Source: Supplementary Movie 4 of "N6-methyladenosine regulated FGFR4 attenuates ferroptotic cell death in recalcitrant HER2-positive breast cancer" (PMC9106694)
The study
The authors work on HER2-positive breast cancer that resists anti-HER2 drugs such as trastuzumab. They test what the receptor tyrosine kinase FGFR4 does in resistant cells, and what happens when it is blocked with roblitinib, a selective FGFR4 inhibitor.

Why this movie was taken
To follow two dyes over time in living cultured MDA-MB-453 cells, a human HER2-positive line with intrinsic anti-HER2 resistance. Three panels side by side, labelled below: DMSO (vehicle), Roblitinib, and Roblitinib+Fer-1 (ferrostatin-1, a ferroptosis inhibitor). Green is Liperfluo, which reports lipid peroxides; red is Sytox, which marks dead cells. Both are overlaid on a greyscale transmitted-light image. The printed clock reads 24 h in the first usable frame and 72 h in the last; 187 frames. The frame interval, drug doses for this movie and scale are not given. The cell line comes from the supplement's caption, not from a label in the frames.

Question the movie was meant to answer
Do the lipid peroxide and cell death signals change over time, in which cells, and do the three treatments differ?

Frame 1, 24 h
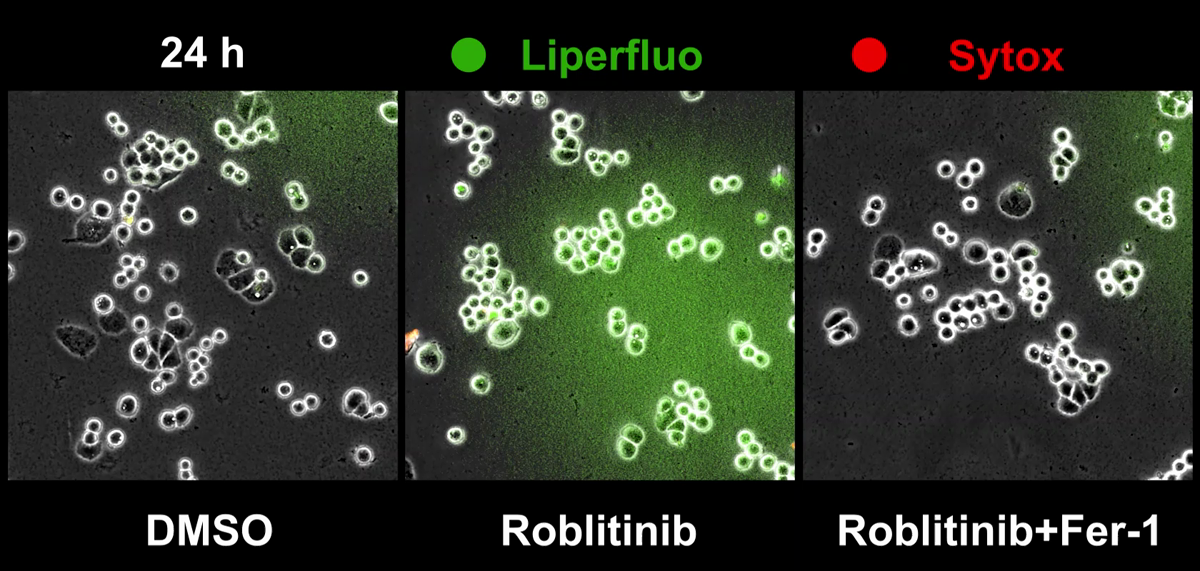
These MDA-MB-453 breast cancer cells grow as loose, weakly attached clusters, and other work shows that their FGFR4 carries an activating mutation (PMC7224384), which could sustain growth signalling when HER2 is blocked. Like all cells, they must keep the polyunsaturated lipids of their membranes from oxidising: glutathione feeds GPX4, which reduces lipid peroxides before iron can drive a chain reaction. If that defence fails, membranes rupture by ferroptosis. The experiment asks whether silencing FGFR4 with roblitinib weakens this defence. Liperfluo fluoresces when lipid peroxides oxidise it, Sytox reaches DNA only once the plasma membrane leaks, and ferrostatin-1 traps lipid radicals, so it should prevent both signals if the death is ferroptotic.

At 24 h nearly all cells still hold intact membranes: they are rounded or polygonal with sharp, phase-bright borders, and Sytox is confined to rare spots, such as one at the edge of the roblitinib panel and a small double-labelled body in a DMSO chain. Many roblitinib-treated cell bodies glow with Liperfluo, but a strong, uneven haze fills the medium around them, and cells in the hazy corners of the other panels glow about as much where the haze is equally strong. This signal therefore does not yet show drug-induced peroxidation. One compact Liperfluo spot within the left roblitinib cluster does stand out from the haze. DMSO and ferrostatin-1 cells are mostly dark, and both include some larger, spread cells.

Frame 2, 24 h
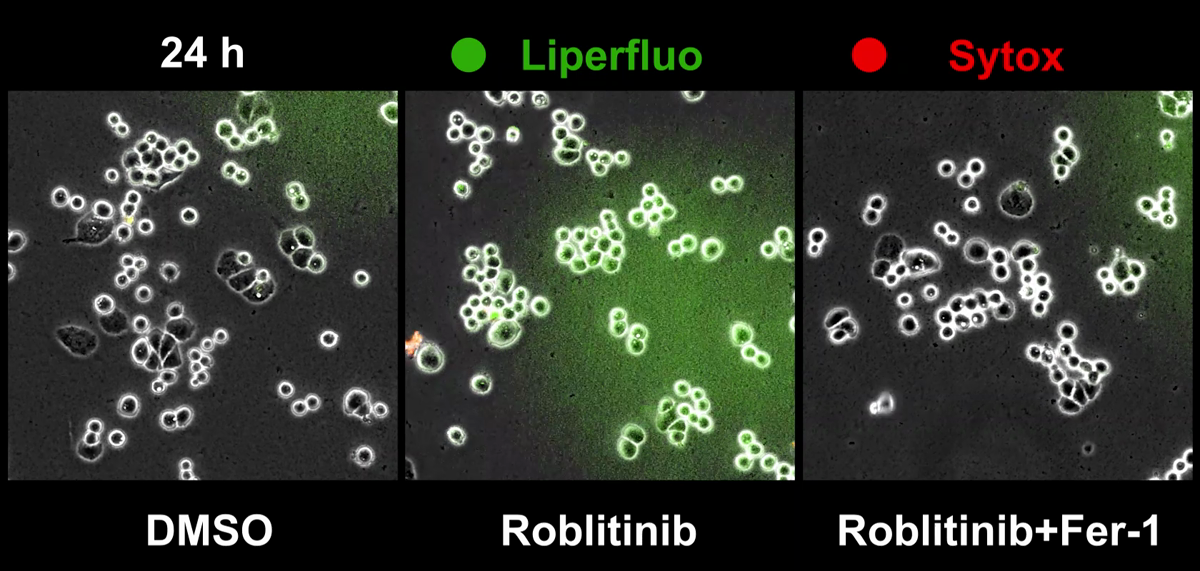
The attached cells in all three conditions stay intact over this short step, about 16 minutes if frames are evenly spaced between clock changes. They keep their positions, cluster contacts and sharp phase-bright borders, and no further cells clearly become Sytox-positive. Whatever FGFR4 inhibition is doing to lipid defence, it has not yet breached their membranes, as expected if peroxides must build up first.

The strongest Liperfluo signals under roblitinib sit in small, blurred bodies. Two in the upper right have gone, while another now appears below the small triangular cluster. Such quick turnover suggests loose cells or debris drifting through the medium rather than attached cells suddenly oxidising; one loose, unlabelled body also appears with ferrostatin-1. The compact spot within the left cluster behaves differently: it stays in place, so it belongs to a cell or corpse held there.

Cell signal otherwise follows the medium haze, which has faded slightly, and roblitinib-treated cells outside it remain mostly dark.

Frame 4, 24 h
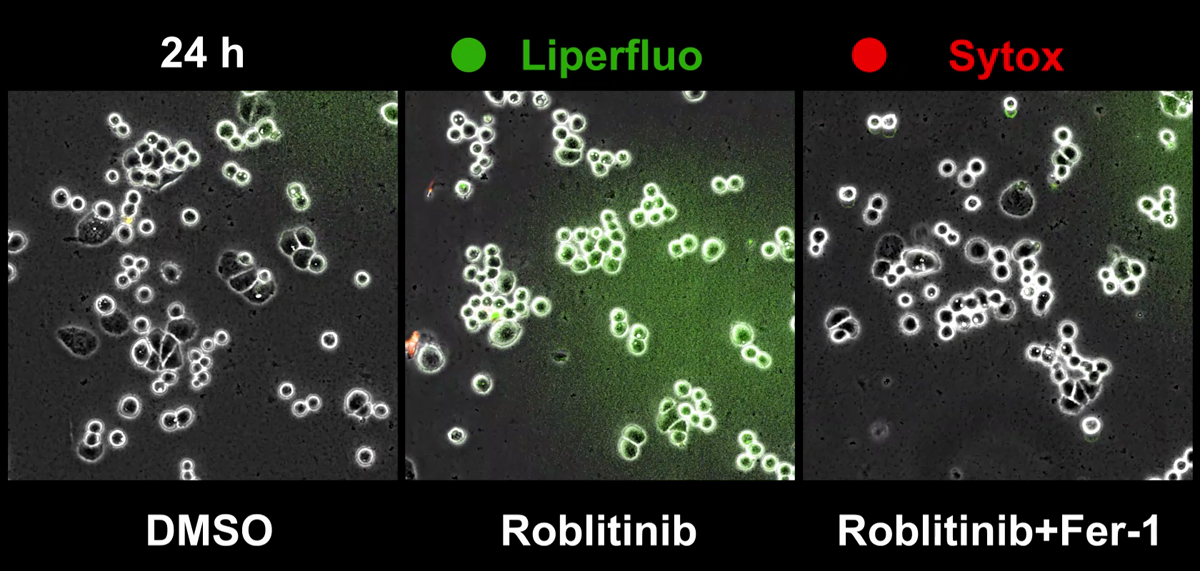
The attached cells in all three conditions still keep their lipid defences and membranes intact: clusters hold their places and sharp phase-bright borders, and none of these cells takes up Sytox. A thin Sytox-positive sliver does appear under roblitinib beside the upper-left cells, but no cell stood there before. It is therefore probably a drifting remnant of a cell that died earlier, not a new death.

The cells that change are the loosely held ones. With ferrostatin-1, several rounded, phase-bright cells arrive in open spaces, some as pairs, and faint Liperfluo outlines lie just beside several of them, probably because they moved between exposures of the two channels. This fits a line that attaches weakly, so arrival or loss of a round cell cannot be read as division or death.

The Liperfluo haze fades again in every panel, and the roblitinib cells dim with it, so no treatment-specific peroxidation is yet evident.

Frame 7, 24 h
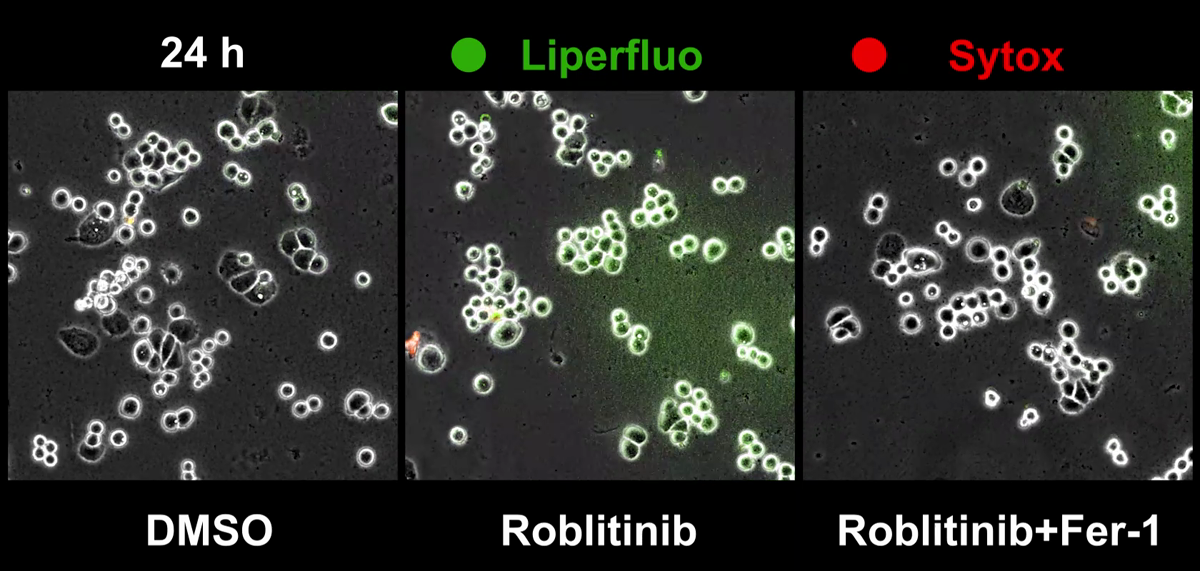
Roblitinib-treated cells show their first visible injury, before either dye marks it. The large paired cells at the lower end of the chain near the top lose their phase-bright halo in place, and one cell of the small triangular cluster turns darker and less sharply edged while its neighbours stay bright. This probably reflects swelling, which dilutes the cytoplasm and lowers its optical contrast. Neither site gains Sytox, so the membranes still hold out the dye, and no compact Liperfluo signal stands out there from the fading haze.

Cells in suspension are meanwhile carried between attached clusters. In the DMSO panel, a clump of about ten rounded, phase-bright cells enters from the side and comes to lie over a small group that stays in place beneath it; a separate group of four appears lower down. These cells exclude Sytox and show little Liperfluo, so they are probably living cells, consistent with this line's round, grape-like, loosely attached growth (PMC8749978). The sudden crowding is transport, far too fast for division.

Dead material is mobile too. The Sytox-positive sliver under roblitinib has gone, and a faint Sytox-positive body now lies in open space with ferrostatin-1, where no cell had been. Neither is evidence of a drug effect. Attached DMSO and ferrostatin-1 cells keep sharp borders.

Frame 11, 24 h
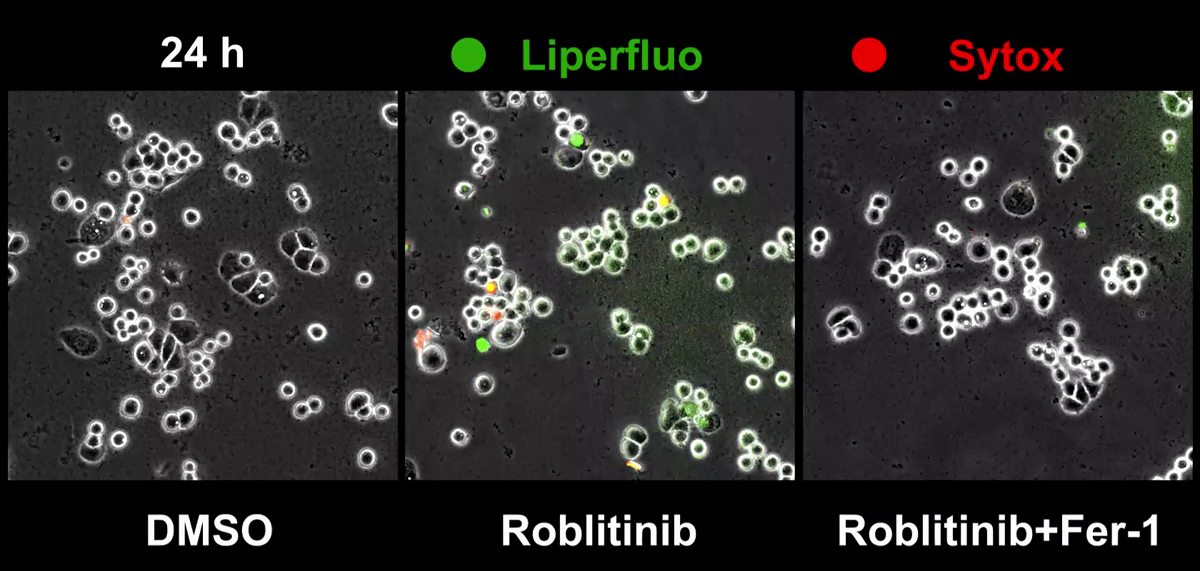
Roblitinib-treated cells that lost their halo in place now light up, which marks the first local membrane failures. In the small triangular cluster, the attached cell that had darkened becomes Liperfluo-bright about 16 minutes later, then gains Sytox in the next frame, and keeps both. In the upper part of the left cluster, a small attached cell dulls and carries both dyes within about half an hour. The upper of the two large cells in the top chain swells, then turns Liperfluo-bright, still without Sytox. Because each was an attached cell that changed first in shape, a drifting corpse is unlikely. Injury, peroxidation, then leakage is the order expected of ferroptosis.

The older spot in the left cluster loses Liperfluo while its Sytox strengthens. A double-labelled body in a DMSO chain also loses Liperfluo, so this fading belongs to old corpses generally and not to the drug. Strong Liperfluo without Sytox also appears in a loose body near the left cluster, which is drifting, and over the bottom cluster, where it could be oxidised cells or debris.

Attached DMSO and ferrostatin-1 cells gain no lasting Sytox. In DMSO, the overlying clump leaves, exposing the attached group beneath, and several rounded cells settle over a flat cell, confirming weak attachment. Haze keeps fading, so these compact signals are not simply background.

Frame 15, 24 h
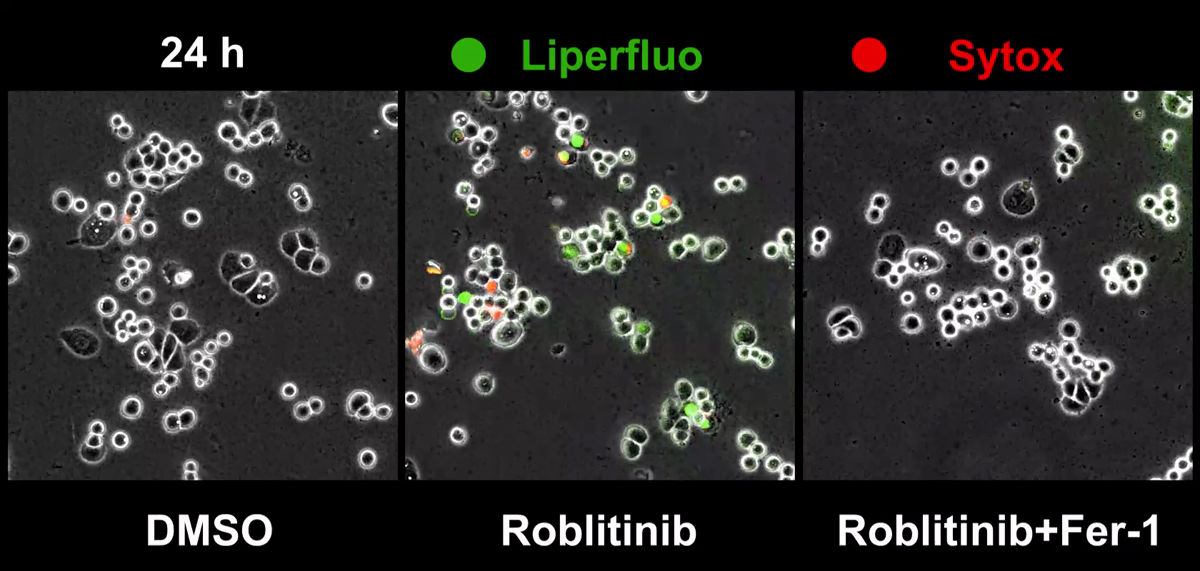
Roblitinib-treated cells now appear to oxidise in place, which strengthens the case for failing lipid defence. Two attached cells in the central cluster, unlabelled before, gain Liperfluo gradually while keeping their neighbours; one also acquires Sytox along its outer edge. A cell low in the triangular cluster brightens similarly, and one in the small group below follows. This gradual rise within established cells is hard to explain by drift, and the background haze is fading.

Older double-positive bodies in the triangular and left clusters lose Liperfluo but keep Sytox. Together these cells suggest a sequence: peroxides accumulate, the membrane leaks, then the oxidised dye probably escapes or degrades while Sytox remains bound to DNA. Low Liperfluo in a corpse therefore does not exclude earlier peroxidation.

Attached cells with DMSO or ferrostatin-1 show no comparable rise; the Sytox-positive bodies that pass through do not stay. Ferrostatin-1's apparent protection points toward ferroptosis, though few cells have responded yet.

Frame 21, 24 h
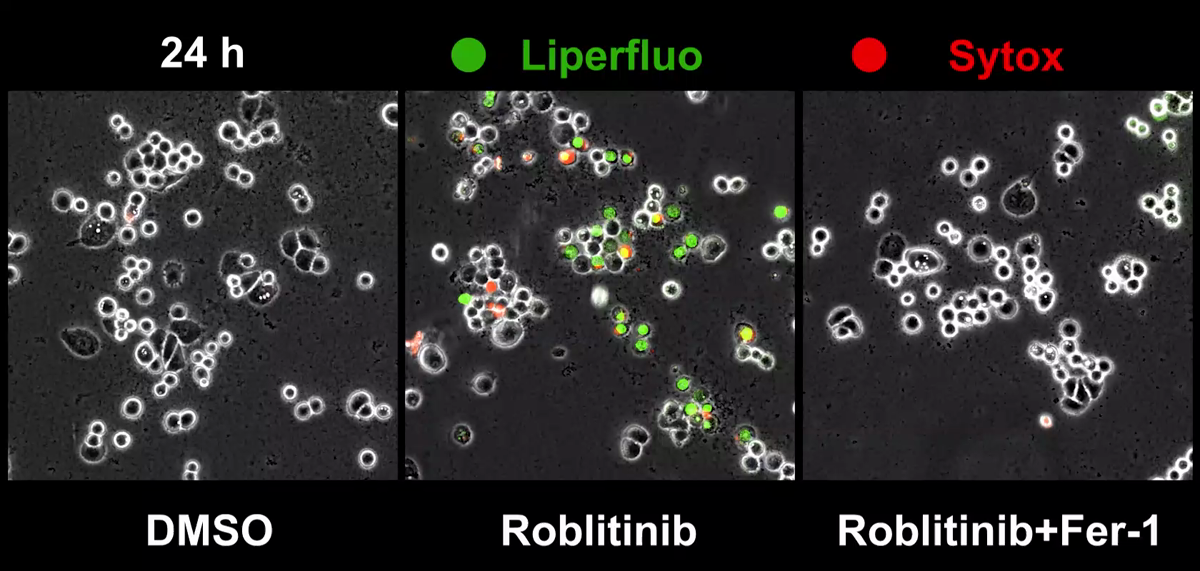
Roblitinib-treated cells are now failing in groups. In the small group below the central cluster, one cell brightens first, then its neighbours follow until all four carry compact Liperfluo signal, and the left pair begins to take up Sytox. Cells in the central cluster, the pair to its right and the end of the upper chain follow. Some lose their phase-bright halo before Liperfluo brightens, probably as the cytoplasm swells and dilutes. Visible injury can therefore precede the strong dye signal, so Liperfluo may partly report late, runaway oxidation.

Ferroptosis spreads between neighbours in other cultures. That could explain these groups, but shared sensitivity could too, since most of the left cluster remains intact. In the triangular cluster the Sytox-positive corpse disappears, so dead cells also detach and remaining Sytox undercounts deaths.

Attached DMSO cells stay intact, as do those with ferrostatin-1, where only a loose Sytox-positive body and corner Liperfluo signal appear. The contrast strengthens the case for lipid-radical-driven death.

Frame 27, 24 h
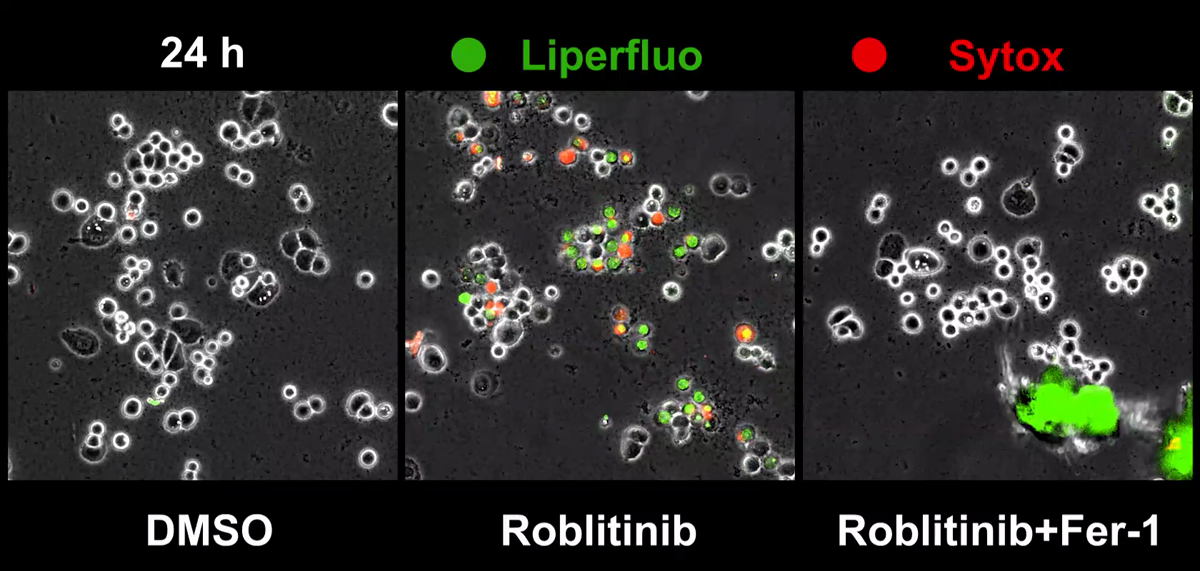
Roblitinib-treated cells are passing from lipid oxidation into membrane rupture. In the group of four below the central cluster, the left pair shifts from mainly Liperfluo to strong Sytox while the right pair still shows Liperfluo alone. Cells at the central cluster's right edge and along the upper chain make the same shift, supporting the sequence of peroxidation, then leakage. More of the central cluster now carries Liperfluo, and cells at the top of the left cluster lose their halo as weak Liperfluo appears. An isolated pair to the upper right dulls without either dye, further evidence that swelling or another injury can come before strong signal.

With ferrostatin-1, a huge Liperfluo-bright mass suddenly covers the lower cluster. It is probably floating debris or an aggregate, since those cells were intact just before and uncovered neighbours remain so; it hides their fate but does not show failed protection.

DMSO cells stay largely intact, although one faint Sytox-positive body persists in a chain, suggesting occasional background death.

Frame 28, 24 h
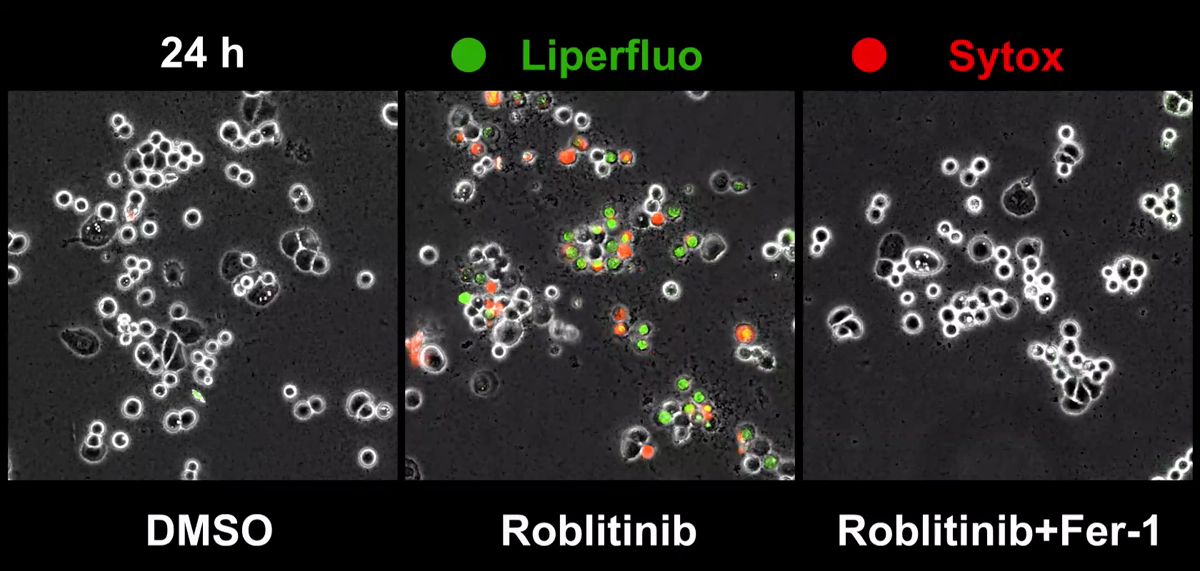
Ferrostatin-1-protected cells turn out to be intact where they had been hidden. The Liperfluo-bright mass has gone, and the cells beneath have tight contacts, sharp borders and neither dye in their bodies. Their neighbours kept their places, so the mass was floating material, as suspected, and its intense signal came from outside the cells. With FGFR4 still inhibited, their survival fits lipid radicals being needed for the death seen with roblitinib alone.

Under roblitinib, leakage gathers pace even in this single step of about 16 minutes: Sytox strengthens in the left pair of the group of four, in the large cell to the right, and at the low edge of the triangular cluster, all cells that had already carried Liperfluo. In the isolated upper-right pair that had dulled without dye, one cell now shows weak Liperfluo, supporting the idea that visible injury can precede strong dye oxidation. In the group of four, the right pair keeps Liperfluo without clear Sytox, so peroxidation and leakage are separated by more than one frame. A Sytox-positive body beside the bottom cells appears abruptly, as a drifting corpse would, though a new death is possible.

DMSO cells stay largely intact; their small Liperfluo sliver has shifted position, marking it as debris.

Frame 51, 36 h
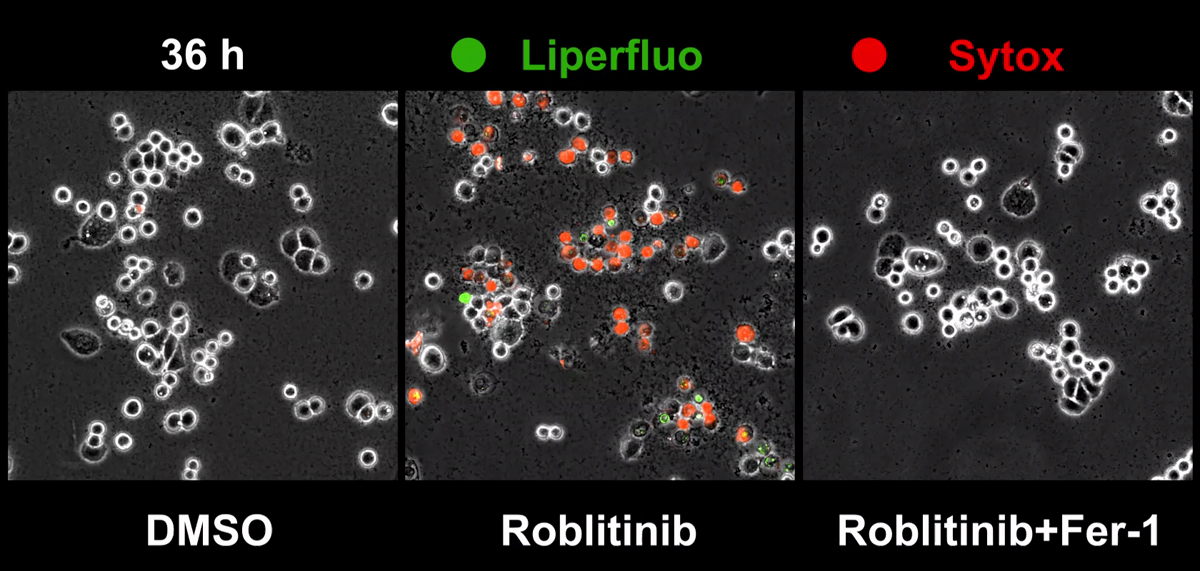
Roblitinib-treated cells are completing the step from lipid oxidation to membrane rupture. Around the central cluster's rim, Liperfluo-bright cells pass through a mixed stage and become strongly Sytox-positive in place. The right pair in the group of four loses Liperfluo before gaining weaker, mottled Sytox, and the upper-right pair that first dulled without dye now leaks too. This supports the sequence of peroxidation, rupture and loss of oxidised dye, so falling Liperfluo here marks death, not rescue. If frames are evenly spaced, this interval spans about six hours, and Sytox follows the first strong Liperfluo by about 1.5 to 6.5 hours in the cells that can be followed.

The response remains uneven: upper cells of the left cluster leak, while most cells below keep bright borders. A Liperfluo-bright body beside them takes up no Sytox, so that signal alone does not predict death; it drifted in and may be debris. The Sytox-positive body beside the bottom cells drifts away.

Ferrostatin-1 cells remain intact. In DMSO most cells do too, but one spindle-shaped cell under the uppermost cluster, which had already drawn in, abruptly loses its bright outline and becomes dark and granular without Liperfluo. Occasional cells therefore fail without FGFR4 inhibition and without visible peroxidation.

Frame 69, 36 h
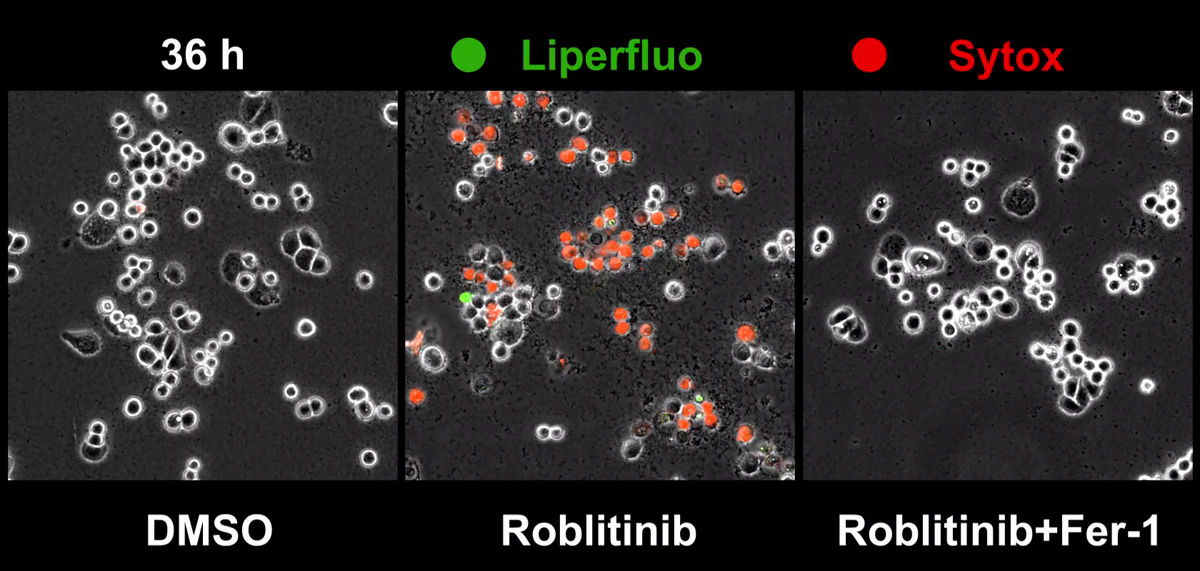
Roblitinib-treated cells have largely finished the first wave of death, and few new cells are entering it. Cells that carried mixed signal, at the left edge, in the upper-right pair and near the triangular cluster, now show mainly Sytox, and most residual Liperfluo spots in the central cluster fade. The corpses stay in place, so this is loss of oxidised dye after rupture, not recovery.

Survivors hold out: most lower cells of the left cluster, and scattered pairs, keep bright borders without Sytox, even beside corpses. Death is therefore not spreading inevitably to every neighbour, which weakens simple contact propagation and favours differences in sensitivity, perhaps in iron, GPX4 or oxidisable lipids. The Liperfluo-bright body beside them still excludes Sytox.

Most DMSO cells stay intact and one drifting pair settles, but the cell that darkened under the uppermost cluster now begins to take up faint Sytox, confirming a slow background death with no Liperfluo. Their older Sytox-positive body persists. Ferrostatin-1 cells stay intact. If frames are evenly spaced, this interval spans about four to five hours.

